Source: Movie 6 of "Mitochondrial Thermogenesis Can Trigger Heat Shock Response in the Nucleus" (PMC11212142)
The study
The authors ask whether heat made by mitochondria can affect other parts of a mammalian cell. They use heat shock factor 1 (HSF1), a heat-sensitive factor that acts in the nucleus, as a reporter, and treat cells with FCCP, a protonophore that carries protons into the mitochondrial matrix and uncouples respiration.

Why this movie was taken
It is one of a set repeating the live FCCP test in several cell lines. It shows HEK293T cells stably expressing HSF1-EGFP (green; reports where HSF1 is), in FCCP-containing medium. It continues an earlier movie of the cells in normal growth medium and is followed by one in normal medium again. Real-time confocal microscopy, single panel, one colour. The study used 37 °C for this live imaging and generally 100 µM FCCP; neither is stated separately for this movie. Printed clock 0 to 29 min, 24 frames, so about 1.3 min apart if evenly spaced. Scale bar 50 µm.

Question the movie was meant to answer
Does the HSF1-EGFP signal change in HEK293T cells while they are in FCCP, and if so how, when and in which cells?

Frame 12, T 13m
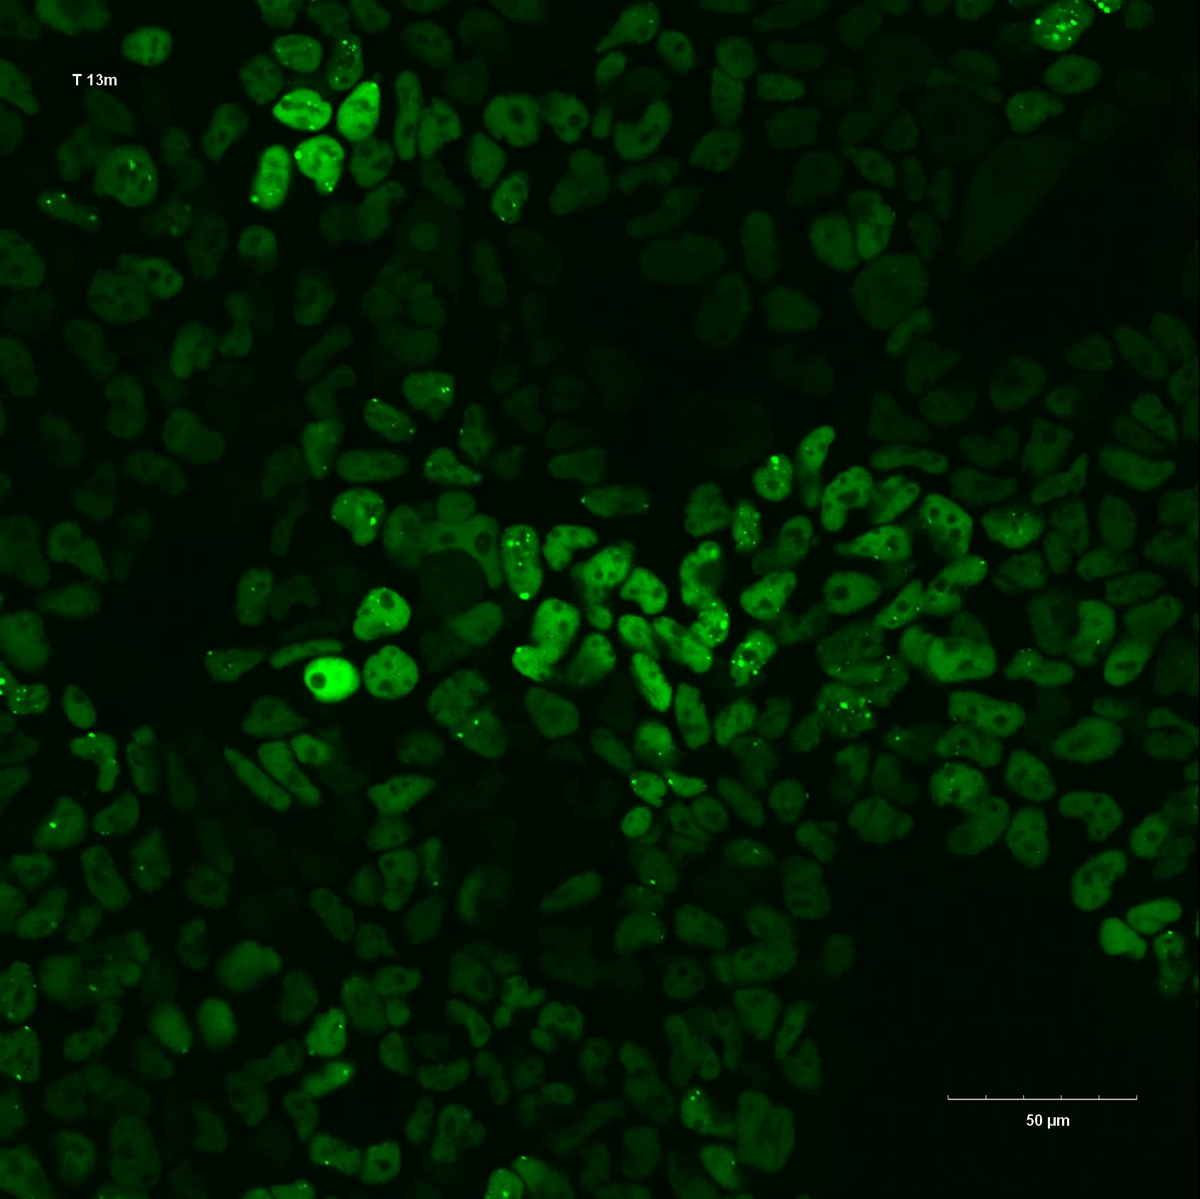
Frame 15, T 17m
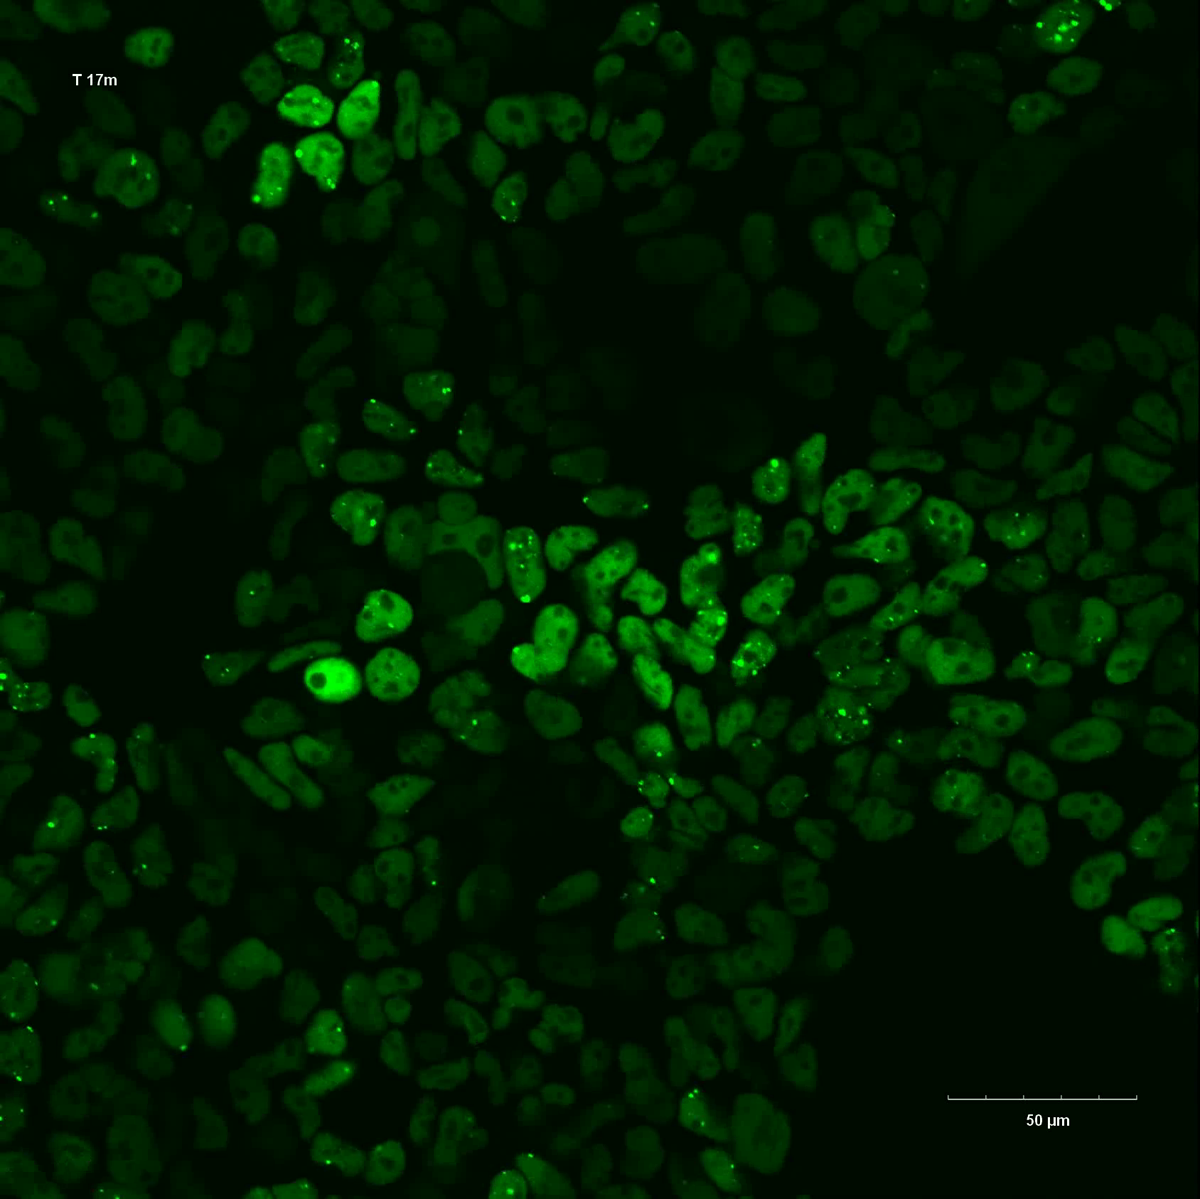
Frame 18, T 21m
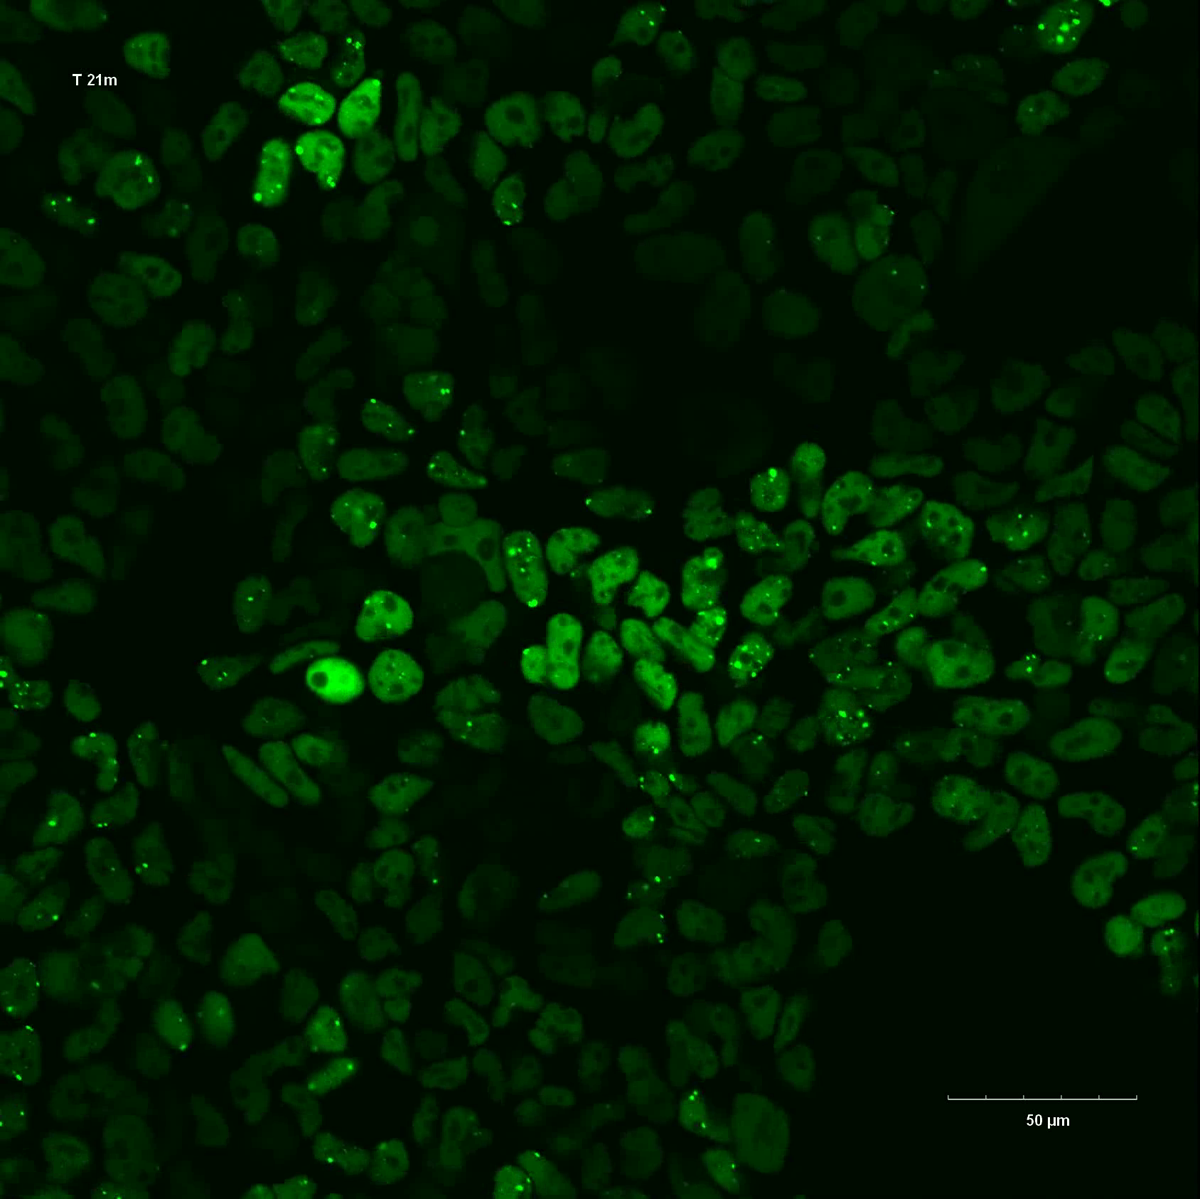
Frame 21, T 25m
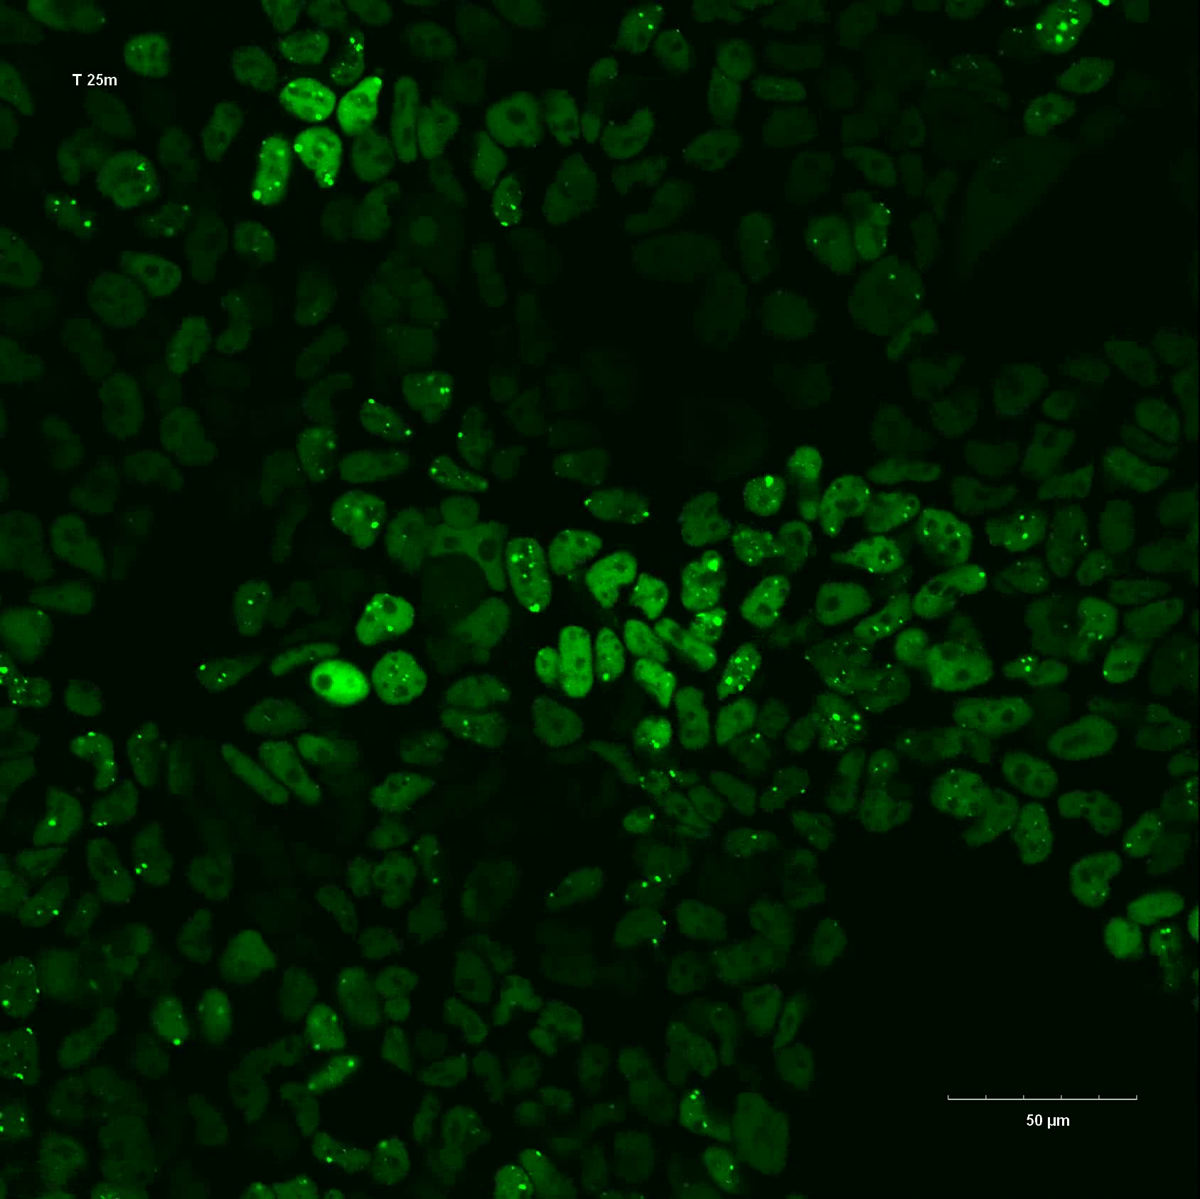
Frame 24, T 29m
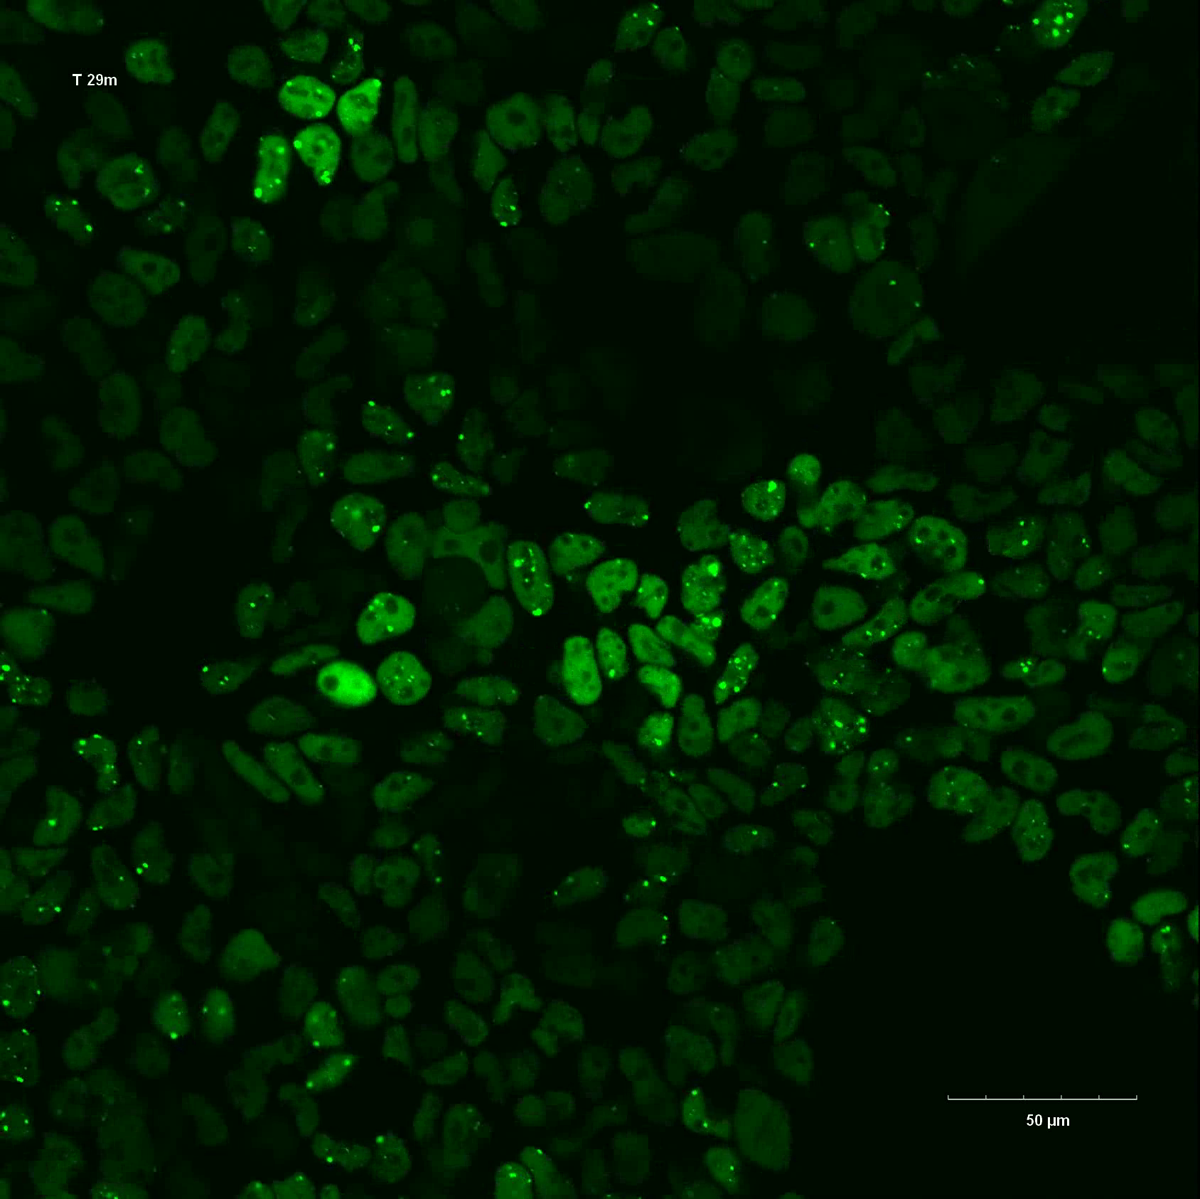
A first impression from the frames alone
Very dim nuclei hold sharp, bright foci over an almost invisible nucleoplasm. Several weak expressors carry one or a few foci that rival those of bright nuclei, while their diffuse HSF1-EGFP is barely visible. If condensation depended only on exceeding a saturation concentration of HSF1, the dimmest nuclei should condense least. High focus-to-nucleoplasm contrast at low expression fits seeding on a limited number of high-affinity DNA sites (inference). It also qualifies the note that brighter nuclei respond more often: expression may set the chance of responding or the number of foci, but not how strongly each site concentrates HSF1. A nucleus lying mostly out of plane could give the same look.

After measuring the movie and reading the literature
Moderately dim nuclei hold bright HSF1 spots
In FCCP, some nuclei with modest HSF1-EGFP form sharp bright spots, but the three nuclei pointed out were of middling brightness at the start and look dark beside a much brighter cluster, while the dimmest nuclei form spots least often.

HSF1 gathers into nuclear foci when cells sense proteotoxic stress; in human cells the main sites are satellite III repeats. The first reader saw sharp foci in nuclei that look almost black below the central cluster, and argued for seeding on DNA sites rather than a concentration threshold. That mechanism cannot be tested here: there is no z-stack, FISH or mutant.

The foci are real. In a column of three nuclei they emerge between frames 9 and 16, persist to frame 24 and fade after washout; the same cells have none before FCCP. Contrast over nucleoplasm is about 5-8 fold.

The dimness is mostly an impression. All three nuclei began above the population median (55th to 69th percentile) and look dark because the cluster beside them is several times brighter. They also faded by 24-34%, more than most. Two of three have soft edges, so a focus shift may contribute; the third is sharp. Depletion into foci is only weakly supported.

Among 220 cleanly tracked nuclei, 76 had a clear focus: 3 of 58 in the dimmest quartile, 38 of 56 in the brightest. A criterion scaled to each nucleus softens this to 15 of 66 against 48 of 67, with almost no detections in frame 1. So dim nuclei do respond, but least often. Integrated signal per focus rises with expression, weakly when clipped nuclei are removed. The focus-to-nucleoplasm ratio falls with expression, but less steeply than random pairing would give. In two U2OS movies, focus strength rises with expression and the ratio is flat. The claim that expression does not set how strongly a site concentrates HSF1 is therefore not supported. One large, sharply outlined, truly dim nucleus with two strong foci remains an exception.

One result favours the reader's broader point. Responders' nucleoplasm remains nearly proportional to starting brightness, with no shared plateau, unlike a one-component saturation model. Unlabelled HSF1, other components and the small fraction of signal in foci leave the alternative open.

The source paper plots foci per cell, and Figures 3A and 4E already show bright foci over dark nuclei; none of the figures opened plots focus strength against expression. The nearest paper opened, PMC3704536, shows stress bodies at low reporter levels that need DNA binding, under heat shock. What remains new is per-nucleus numbers from one field.

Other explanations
1. Out-of-plane nucleus: possible for 2 of the 3 (about 35% that it contributes). U and M have soft edges (0.150, 0.152 vs population 0.198), foci at the rim, and dimmed more than typical; Lw is sharp (0.203). As a class, high-contrast nuclei are as sharp as all (0.198 vs 0.198), although that set includes some bad segments. Not testable further without z.
2. Depletion of nucleoplasm into foci: weak (about 15%). Responders and non-responders matched at 20-60 counts do not differ significantly (0.78 vs 0.84, p=0.20); U and M barely recover in movie 7. The direction does favour it slightly. Bleaching or focus drift for the general fall is inference.
3. Saturation threshold on total HSF1, with endogenous protein unseen, or multi-component condensation: open (about 30%). For: the dimmest nuclei respond least. Against the one-component form: no shared plateau.
4. Compression or segmentation artefact for the foci: rejected in the column (foci persist in at least 8 frames and into another file; frame 1 gives 2 of 315 detections with the relative criterion). It does account for several apparent ultra-high ratios, where the segment was a gap between bright nuclei.

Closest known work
Nearest: PMC3704536 (passages opened). Stable HSF1-eGFP HeLa lines at or below endogenous HSF1 form nuclear stress bodies; DNA-binding and trimerisation domains are required, and K80Q forms none at any concentration used. Same: foci at low reporter level, DNA-site dependence. Differs: heat shock; no per-nucleus focus strength vs expression in the passages read.
PMC7889540 (passages opened): HSF1 overexpression adds occupation of 9q12, read as a lower-affinity site than Yq12. Same: expression sets which and how many sites light up, in line with more foci in brighter nuclei here (rho 0.47). Differs: heat shock, male cell lines.
PMC12918812 (preprint, passages opened): condensates at endogenous HSF1 level; removal of the DNA-binding or trimerisation domain abolishes them in heat and other stresses. Its methods derive condensate number, partition and nuclear mean intensity per nucleus, but I saw no plot of one against the other. No FCCP in the passages read.
PMC7135912 (guessed id for Gaglia 2020, cited in the review file): not in the open collection, not read. Others were search openings only.
Left as new: only the per-nucleus numbers for FCCP-treated HEK293T in this one field.

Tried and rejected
First automated pass gave contrasts above 12x in the dimmest bin; the gallery showed many were gaps between bright nuclei, so those values were dropped and the set cleaned. A plain threshold of 40 gave 66 detections in frame 1 before foci, so a relative criterion was added; a fully relative version showed that the absolute limit understates responses in the dimmest nuclei, which partly favours the first reader. The falling ratio was rejected as evidence by shuffle. The earlier U2OS ratio trend (+0.34 in movie 2) came from including non-responders; among responders it is flat. Green alone under-reads small spots because of colour subsampling, so luma was used. Movie 11 automated counts (18 untracked nuclei) are too few and were not used. U2OS measures assume little nuclear movement.

